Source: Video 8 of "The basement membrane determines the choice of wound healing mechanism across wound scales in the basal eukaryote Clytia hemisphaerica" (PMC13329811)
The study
The authors wound the single layer of large, flat epithelial cells (about 50 µm across) on top of the transparent medusa bell, film living animals, and use drugs to test what actin-based cell behaviours do in wounds of different types and sizes.

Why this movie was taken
It is one of the drug tests on micro-wounds, small holes passing through single cells or lying between neighbouring cells, made by pressing gently on the animal with a coverslip. According to the caption, the animal had low-concentration latrunculin A, which sequesters G-actin and inhibits new actin polymerization; the methods give about 14 nM for 20 min before wounding. Single-panel DIC (transmitted light) view, with no fluorescent marker; greys show relief, not a specific molecule. Frames 5 s apart, 103 frames, so about 8.5 min if none were dropped. No clock, scale bar or label is printed, so the frames themselves do not confirm the treatment. The movies were aligned by software, which probably explains the black borders.

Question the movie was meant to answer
How do micro-wounds and their edges behave over time when actin polymerization is partly inhibited?

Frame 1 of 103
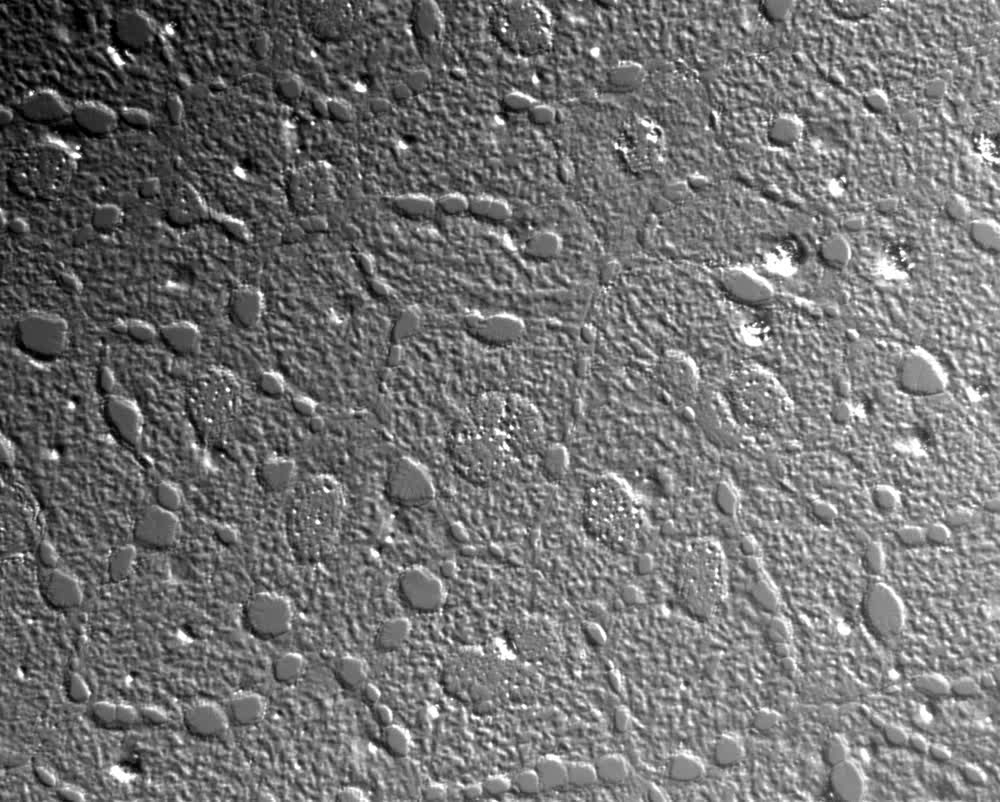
The bell's outer surface is covered by one layer of very thin, flat epithelial cells resting on a basement membrane over the transparent mesoglea. The rough-textured sheet is the cells themselves. Pressing has opened two kinds of micro-wound: smooth, sharply bounded gaps where the matrix lies bare, and larger ovals filled and rimmed with granules. The ovals match the debris-filled wounds within single cells in an untreated companion movie, so they are probably torn cell bodies with spilled contents rather than nuclei.

Many clean gaps line up in chains that trace polygonal cell outlines, with narrow bridges of cell material between them. This suggests that pressing pulled neighbours apart at their junctions while leaving some attachments. Isolated clean gaps away from these lines are probably also holes through single cells.

Earlier work on Clytia found that marginal cells usually close gaps by extending lamellipodia over the matrix, followed by myosin-driven contraction, and that some wounds close by an actin purse string alone [PMC5735930]. Lamellipodia need new actin polymerization, so sequestering G-actin should weaken crawling first. The test is whether edges advance, stall or retract, and by which route.

The gaps are mostly rounded or lens-shaped, consistent with edges under tension. A few contain faint radial lines, possibly thin protrusions or retraction fibres. One frame cannot show which way any edge is moving.

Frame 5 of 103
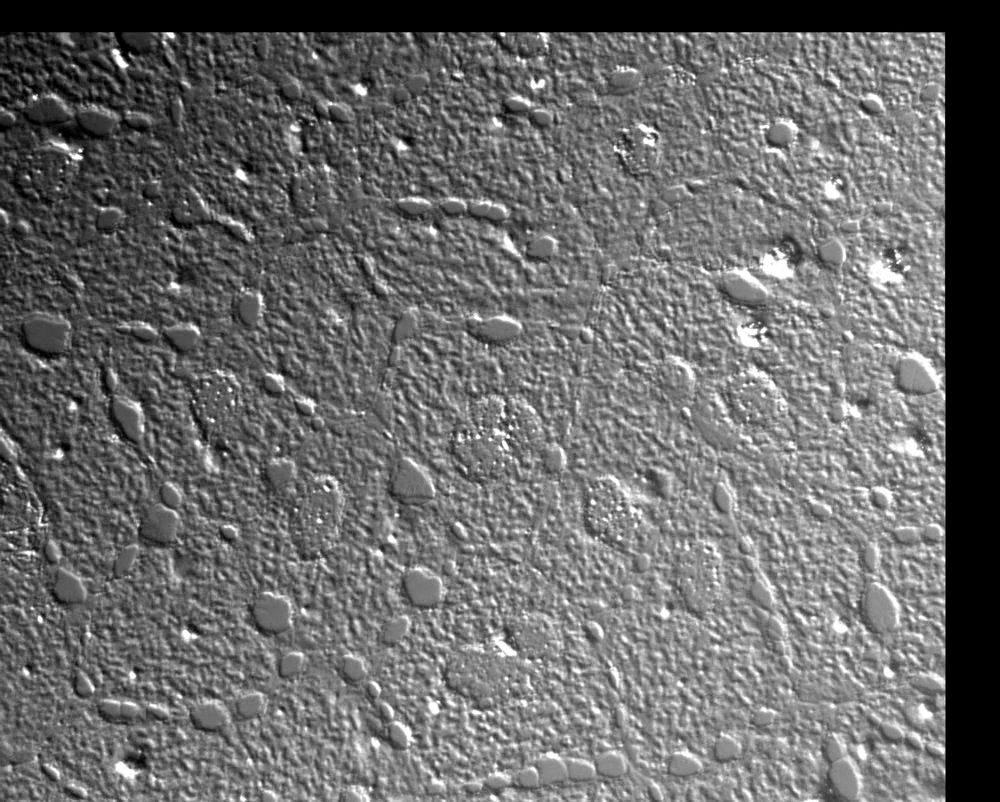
Cells around the clean gaps are already moving inward, so whatever the dose of latrunculin has done, it has not blocked closure in these first 20 s. Gaps of all sizes shrink together, most visibly losing ground along the cell borders, where strings of beads thin as neighbours draw together between their bridges. The smallest nearly disappear because they have least matrix left to cross. One larger gap near the centre stays roughly triangular, and the debris-filled wounds narrow only slightly.

The exposed matrix inside most gaps stays plain, without the broad inner step that lamellipodia make in gaps of an untreated companion movie. Crawling therefore looks weak, and contraction around the rim is the likelier motor, although very thin protrusions could escape this contrast.

The sheet as a whole draws together by about 1% in both directions, far less than the gaps lose, so elastic recoil or sheet contraction can only be part of the closure. No gap clearly widens, so there is no sign yet of cells losing their hold under tension.

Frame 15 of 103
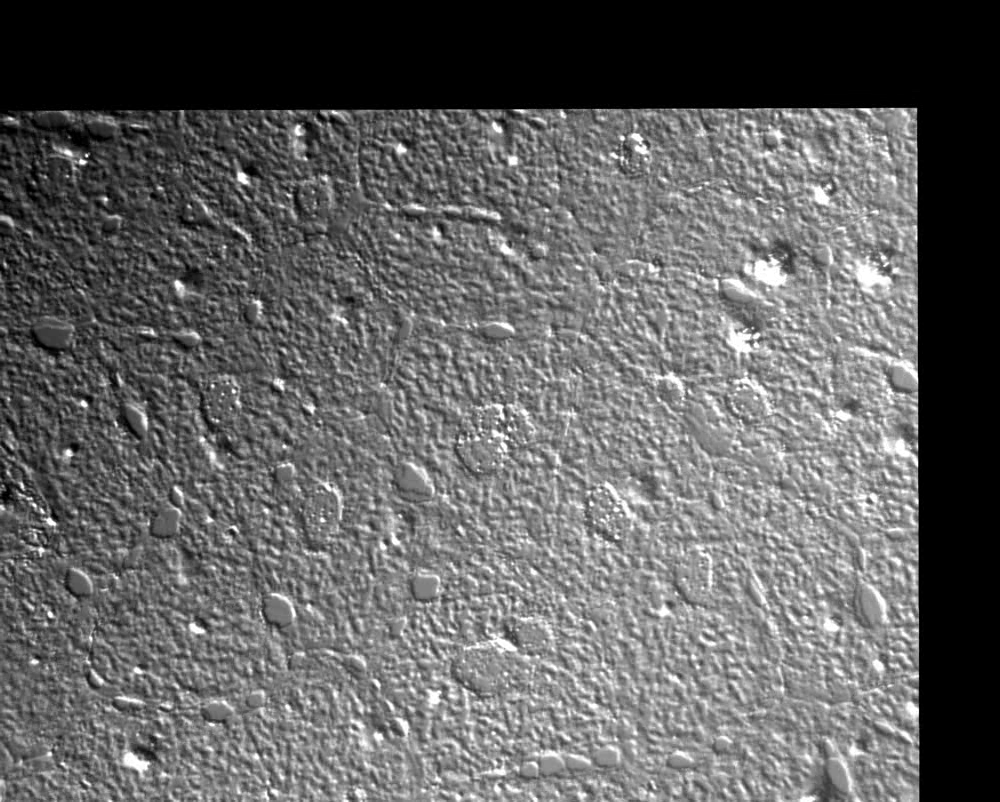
Closure spreads through the sheet over these 50 s, so the cells keep enough edge-advancing machinery at this latrunculin dose to keep covering matrix. Many small gaps disappear, and a row of rounded openings along one upper cell border flattens into a narrow slit, as expected if neighbours are meeting across a separated junction. The larger holes shrink substantially but stay open, including several in a row along the lowest visible border. The debris-filled wounds within cells also contract, with several about a fifth narrower than at the start and their granules drawn closer together.

Some margins become angular, including one hole that turns nearly square. This does not require crawling: with cytochalasin B, where the authors report ring contraction without lamellipodia, closing gaps become angular too. A narrow ledge inside the triangular gap could be a short protrusion or just a sloping rim, and broad lamellipodia are still not visible.

Landmarks and gaps across the field draw together by about 2%, which could help closure, so shrinking gaps alone do not measure actin at the edge. No edge clearly retracts.

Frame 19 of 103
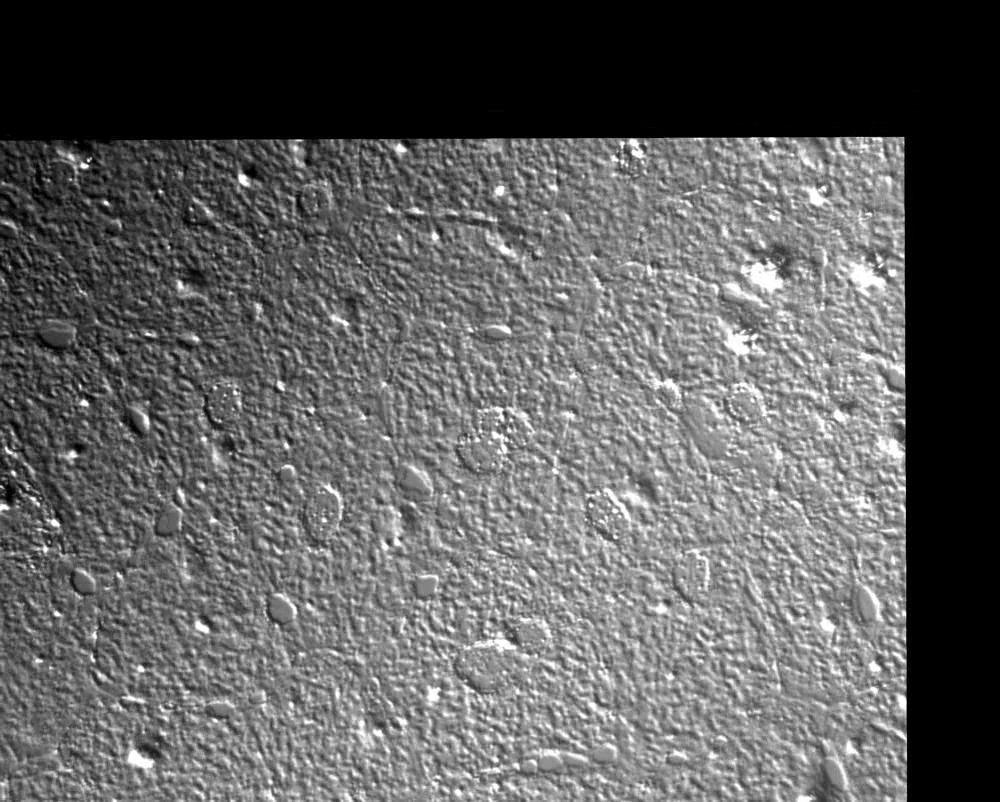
The cells keep covering matrix over these 20 s, so closure continues without a stall at this drug dose. The smallest openings are nearly gone or fade into the sheet. The arched string of gaps along a lower-left cell border thins to a faint seam, and the slit on the upper border narrows further, consistent with separated neighbours meeting again. Larger clean gaps lose a substantial part of their remaining area but stay open, including several still separated by bridges along the lowest border. The debris-filled ovals keep tightening slowly around their granules.

The sheet also keeps drawing together: widely spaced landmarks approach by about 1%, while the gaps lose far more of their width. Uniform shrinkage of the sheet therefore cannot explain closure, so force is acting at or near the edges. Rim contraction is the best fit because the gap floors remain smooth and no broad lamellipodia appear, although recoil concentrated at the compliant gaps could contribute. The small square gap stays angular as it shrinks, perhaps because a few anchored points on its rim pull unequally. No margin clearly retracts.

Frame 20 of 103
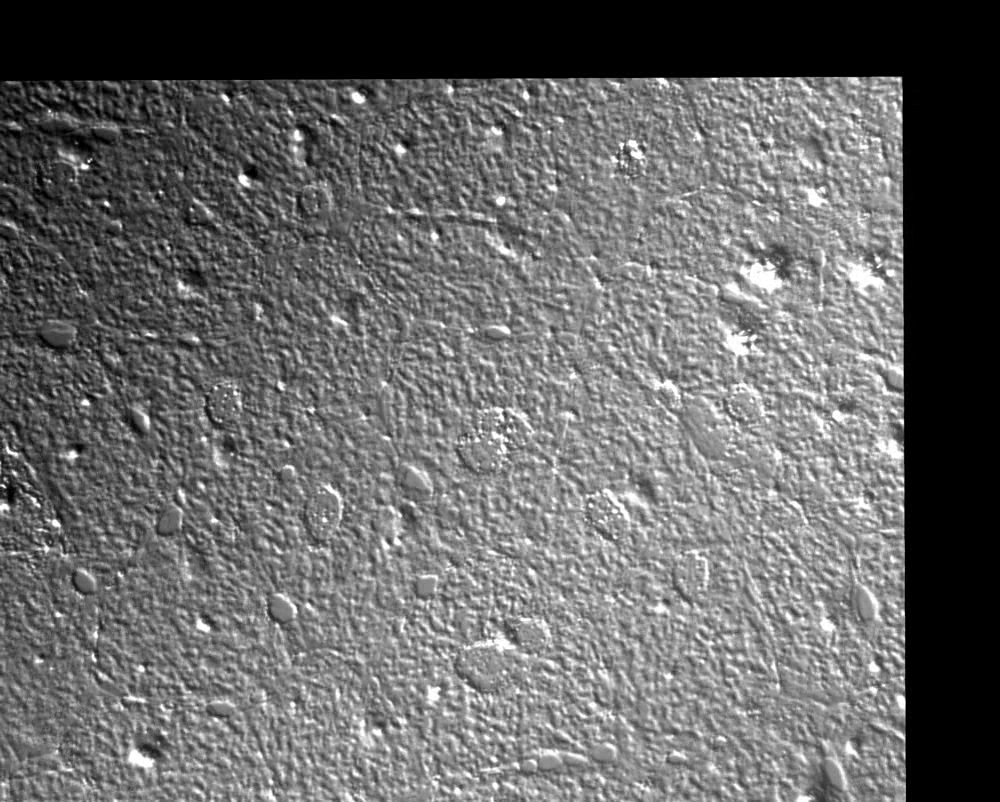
The cells show only a small advance in these 5 s, in keeping with the gradual narrowing before. The larger gaps, including the small square one and the row along the lowest border, keep their shape and lose a little area, and one tiny gap left of centre looks fainter. The debris-filled wounds look unchanged over so short a step. Nothing here suggests that the drug has stalled the edges, since clear narrowing takes tens of seconds.

The field of view jumps relative to the tissue, uncovering more epithelium along the upper edge. Landmarks and gaps keep their spacing to within a few tenths of a percent, so the animal or stage probably shifted as a whole without stretching the sheet. No gap reopens, and the thinned borders stay thin, so the partly rejoined cells were not visibly pulled apart.

The uncovered strip includes a cell border with elongated openings near its left end, another separated junction. It had drifted out of view, so its progress over this interval cannot be judged.

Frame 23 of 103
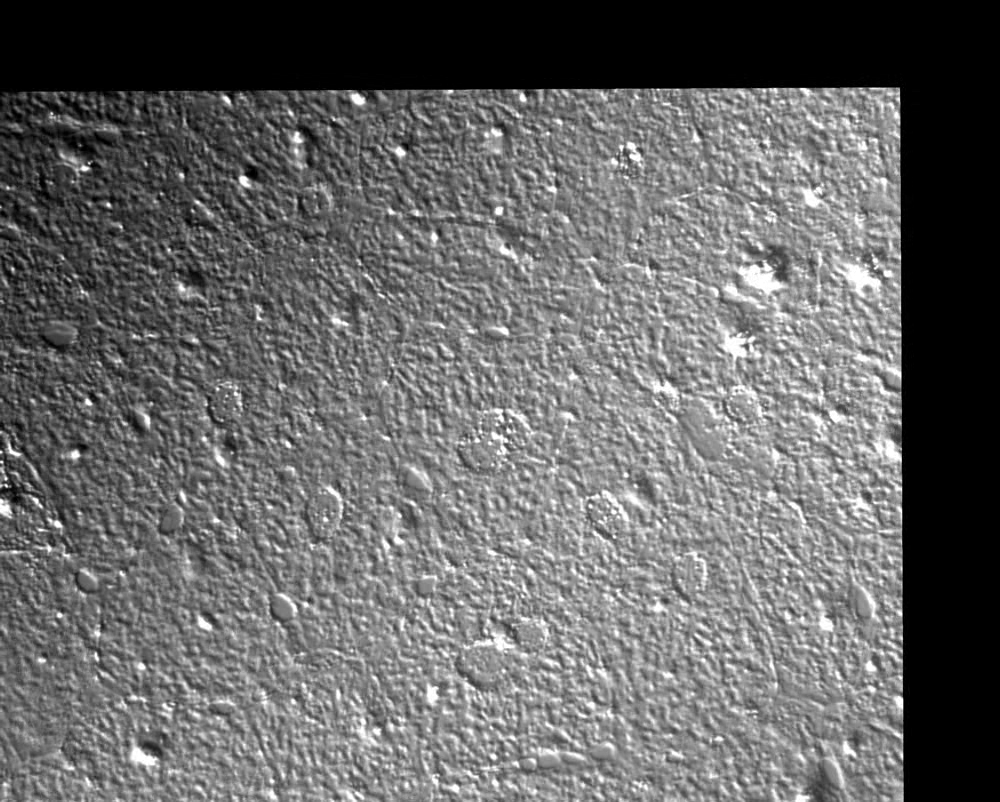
The cells continue to close the gaps over these 15 s at an undiminished pace. The lens-shaped gap between neighbours above the centre shrinks, the slit along the upper border thins toward a continuous seam, and some of the tiniest openings left of centre blend further into the sheet. The small square gap gets smaller but keeps corners, so its rim is not pulling evenly all round. The larger holes narrow further, and the row on the lowest border stays divided by its bridges. No broad lamellipodium spreads across any of them.

Opposite sides of the sheet draw together by only up to about half a percent, mostly along one axis, so overall compaction adds little to the closing of individual gaps here. The smooth oval beside a debris-filled wound on the right barely changes. It lacks the sharp bright and dark rim of the gaps, so it is more likely a thin, organelle-poor part of a cell beside its border than a hole. No margin clearly retracts, so residual actin seems sufficient to hold and draw in the edges.

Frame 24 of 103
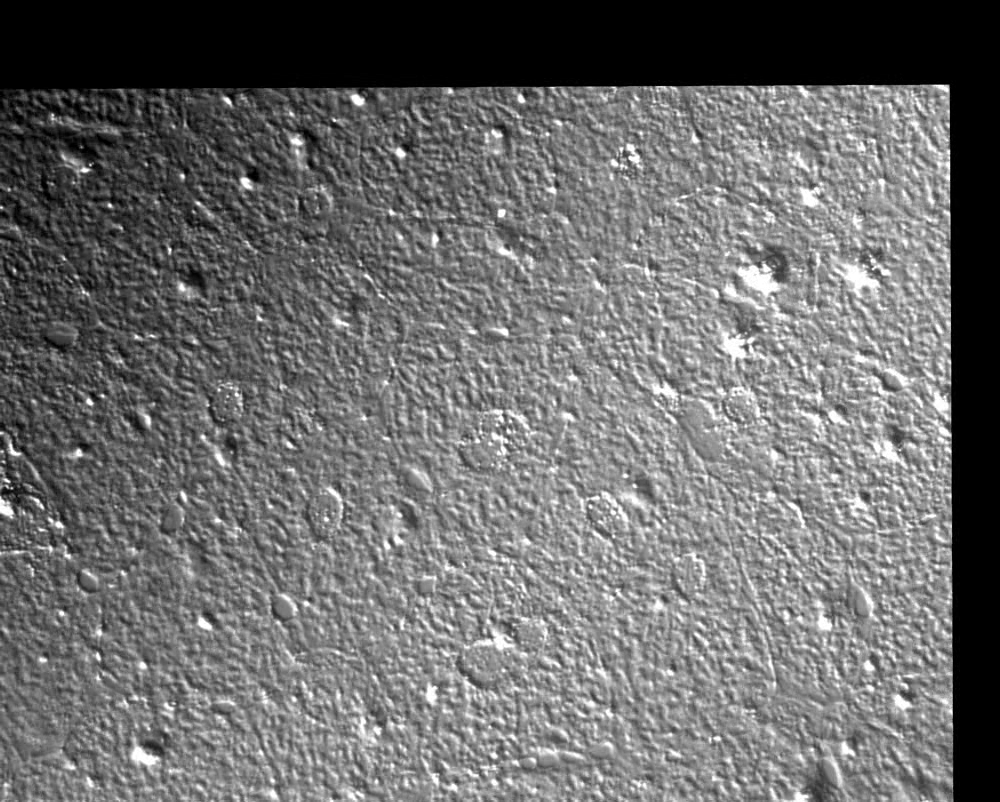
The cells make only a slight advance in these 5 s. The square gap and one rounded hole narrow a little further, while the lens-shaped gap above the centre and the bridged row along the lowest border keep nearly the same outline. The slit on the upper border stays thin and does not reopen. This is closure sampled over too short a step to show much, not a drug-induced stall.

Opposite sides of the sheet still draw together very slightly, by roughly 0.4% along both axes, so the epithelium may still be compacting. That is close to the limit of what the alignment allows.

The view shifts and uncovers more epithelium on the right, including the rest of a narrowed lens-shaped opening. The smooth oval beside the debris-filled wound is again almost unchanged, unlike the closing gaps, which supports reading it as intact thin cytoplasm rather than exposed matrix.

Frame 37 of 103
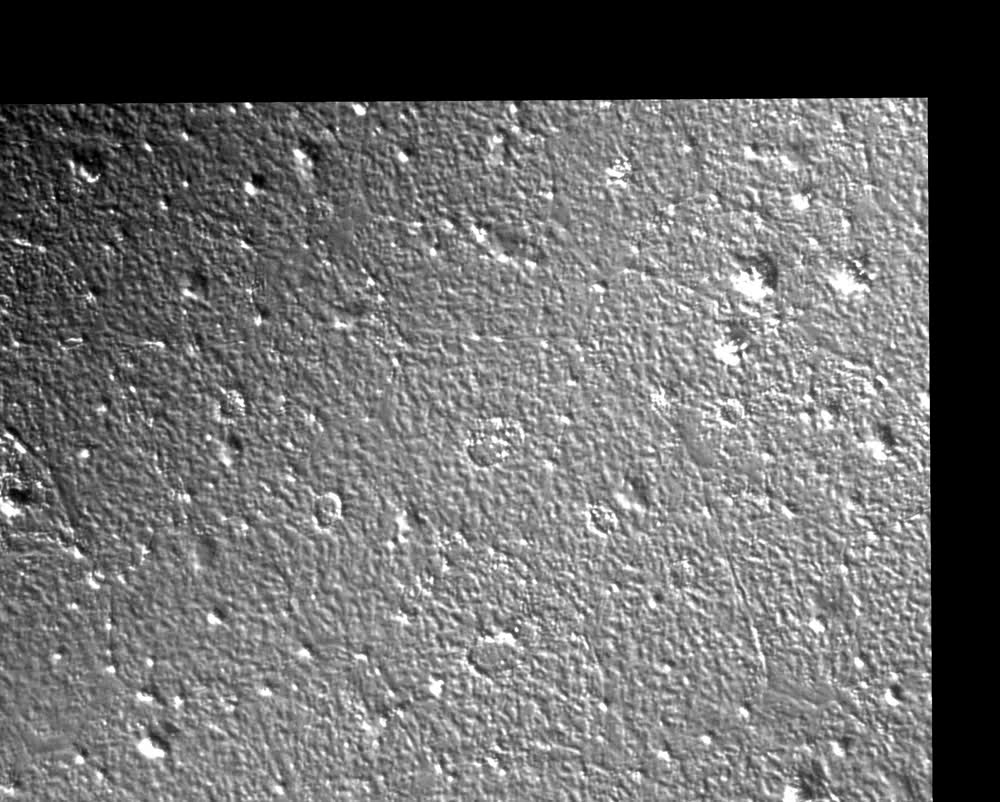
The cells complete closure of most remaining clean gaps in these 65 s, so partial loss of polymerizable actin has not prevented resealing here. The lens-shaped gap above the centre, the square one and the bridged row on the lowest border shrink or fade within the first 20 to 35 s, the larger rounded holes last. None visibly reopens.

The debris-filled wounds within cells are slower but keep contracting throughout: several go from loosely speckled ovals to tight granular rings about half their original width. Their granules crowd together as the rims close, as in untreated animals, where the authors describe contraction that extrudes debris. A slight focus change may sharpen some rims, but it cannot explain this steady narrowing.

The sheet also draws together by roughly 2%, far too little to close the gaps by uniform shrinkage. No broad lamellipodia appear before the gaps vanish, so contraction at the edges probably did most of the work, with thin unresolved protrusions possible at the final contact. The smooth oval on the right persists, a little narrower, without behaving like a closing hole.

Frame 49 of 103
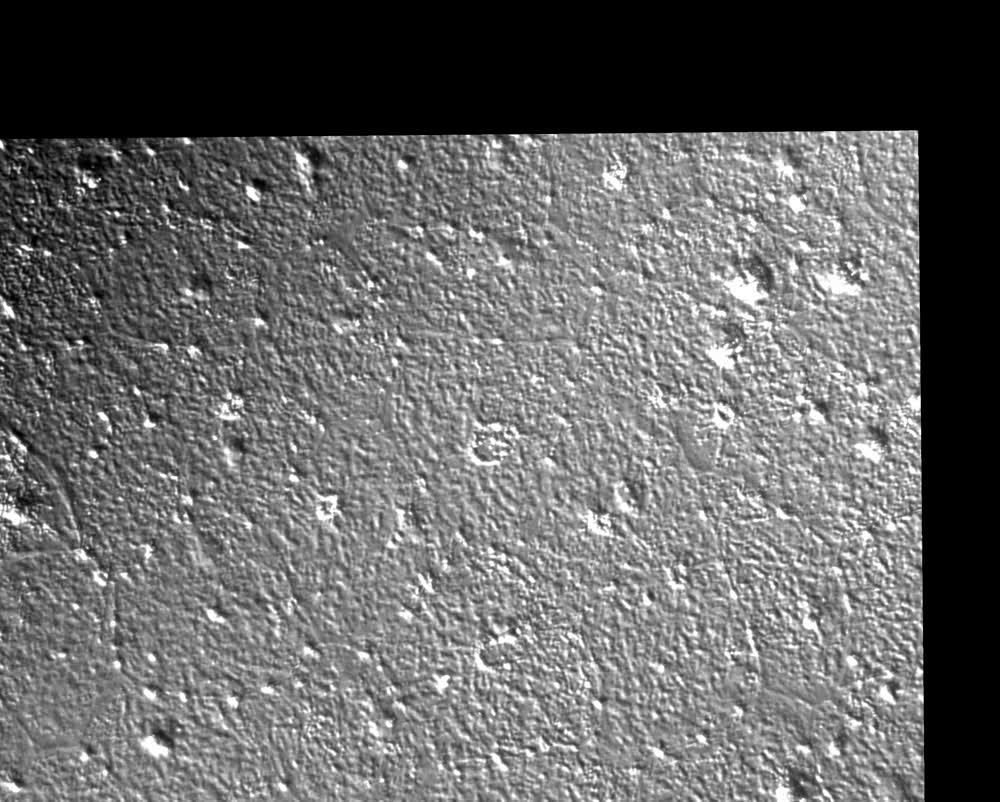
The cells now tighten their debris-filled wounds, which are the slowest to close, while the former clean gaps stay sealed over these 60 s. One left of centre goes from a round ring to a small angular one, the one beside the smooth patch on the right narrows around a dark centre and gains bright radial folds, and another near the centre condenses into a cluster of granules. Their narrowing far exceeds the shrinkage of the sheet, so force acts locally, most likely by contraction of the wound rim gathering the debris.

No former gap reopens and the closed borders hold, so with actin polymerization presumably still partly inhibited, the new contacts bear whatever tension the sheet carries.

The tissue keeps drawing together, by about half a percent along one axis and 1.4% along the other, after most clean gaps are gone. Sheet compaction is therefore not simply a by-product of their closing. It is almost absent in a companion movie with a high latrunculin dose, which suggests that it needs actin rather than being pure elastic rebound, although that animal may have been filmed later after pressing. The smooth patch persists without clear closure.

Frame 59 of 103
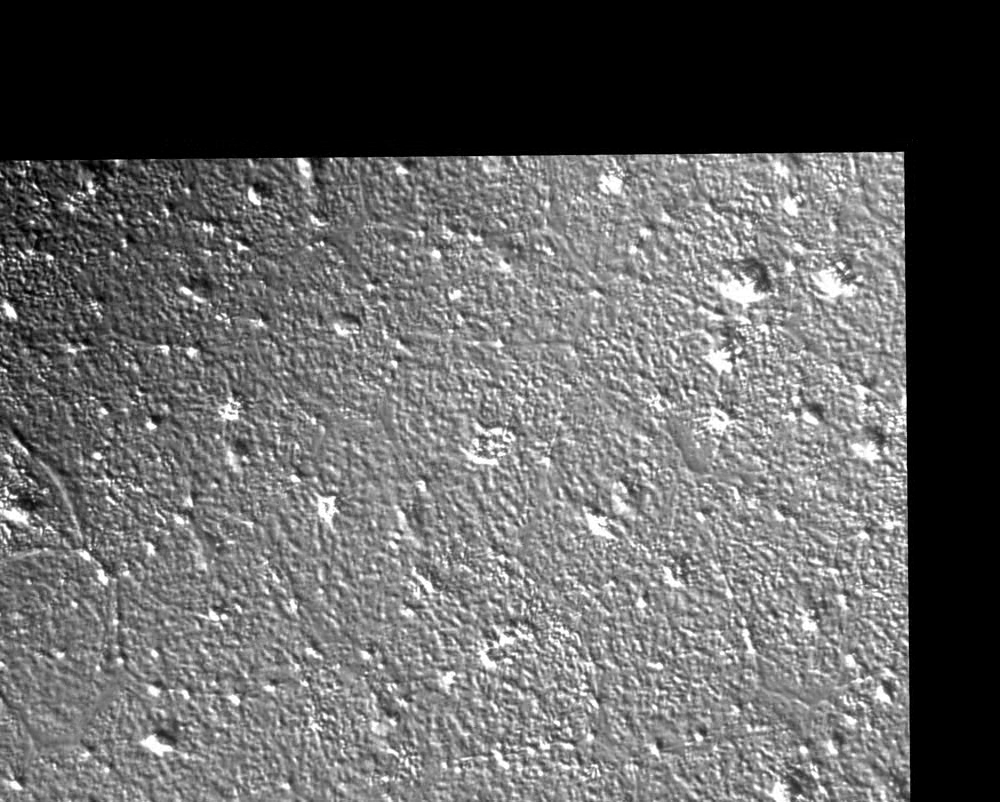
The cells draw in the last small debris-filled wounds, so contractile closure has not stopped under the presumed partial latrunculin block. The ring beside the smooth patch is the clearest case: its dark centre narrows steadily and is nearly lost, leaving a compact focus with short radial lines. The angular ring left of centre narrows to a sliver, the speckled ring above it condenses into a star, and another near the centre becomes a dense spindle of granules.

The radial lines suggest that surrounding cell material puckers as it is drawn to a point. Puckers of this kind accompany actin and myosin contraction at closing Clytia wounds in earlier work [PMC5735930], but fine protrusions meeting could look similar, and neither actin nor membrane is resolved here.

The two largest debris-filled wounds lag: the central one stays an open ring and the one below it flattens. The smooth patch persists. The sheet draws together by only about 0.5%. Some borders look sharper, possibly through focus, but none reopens.

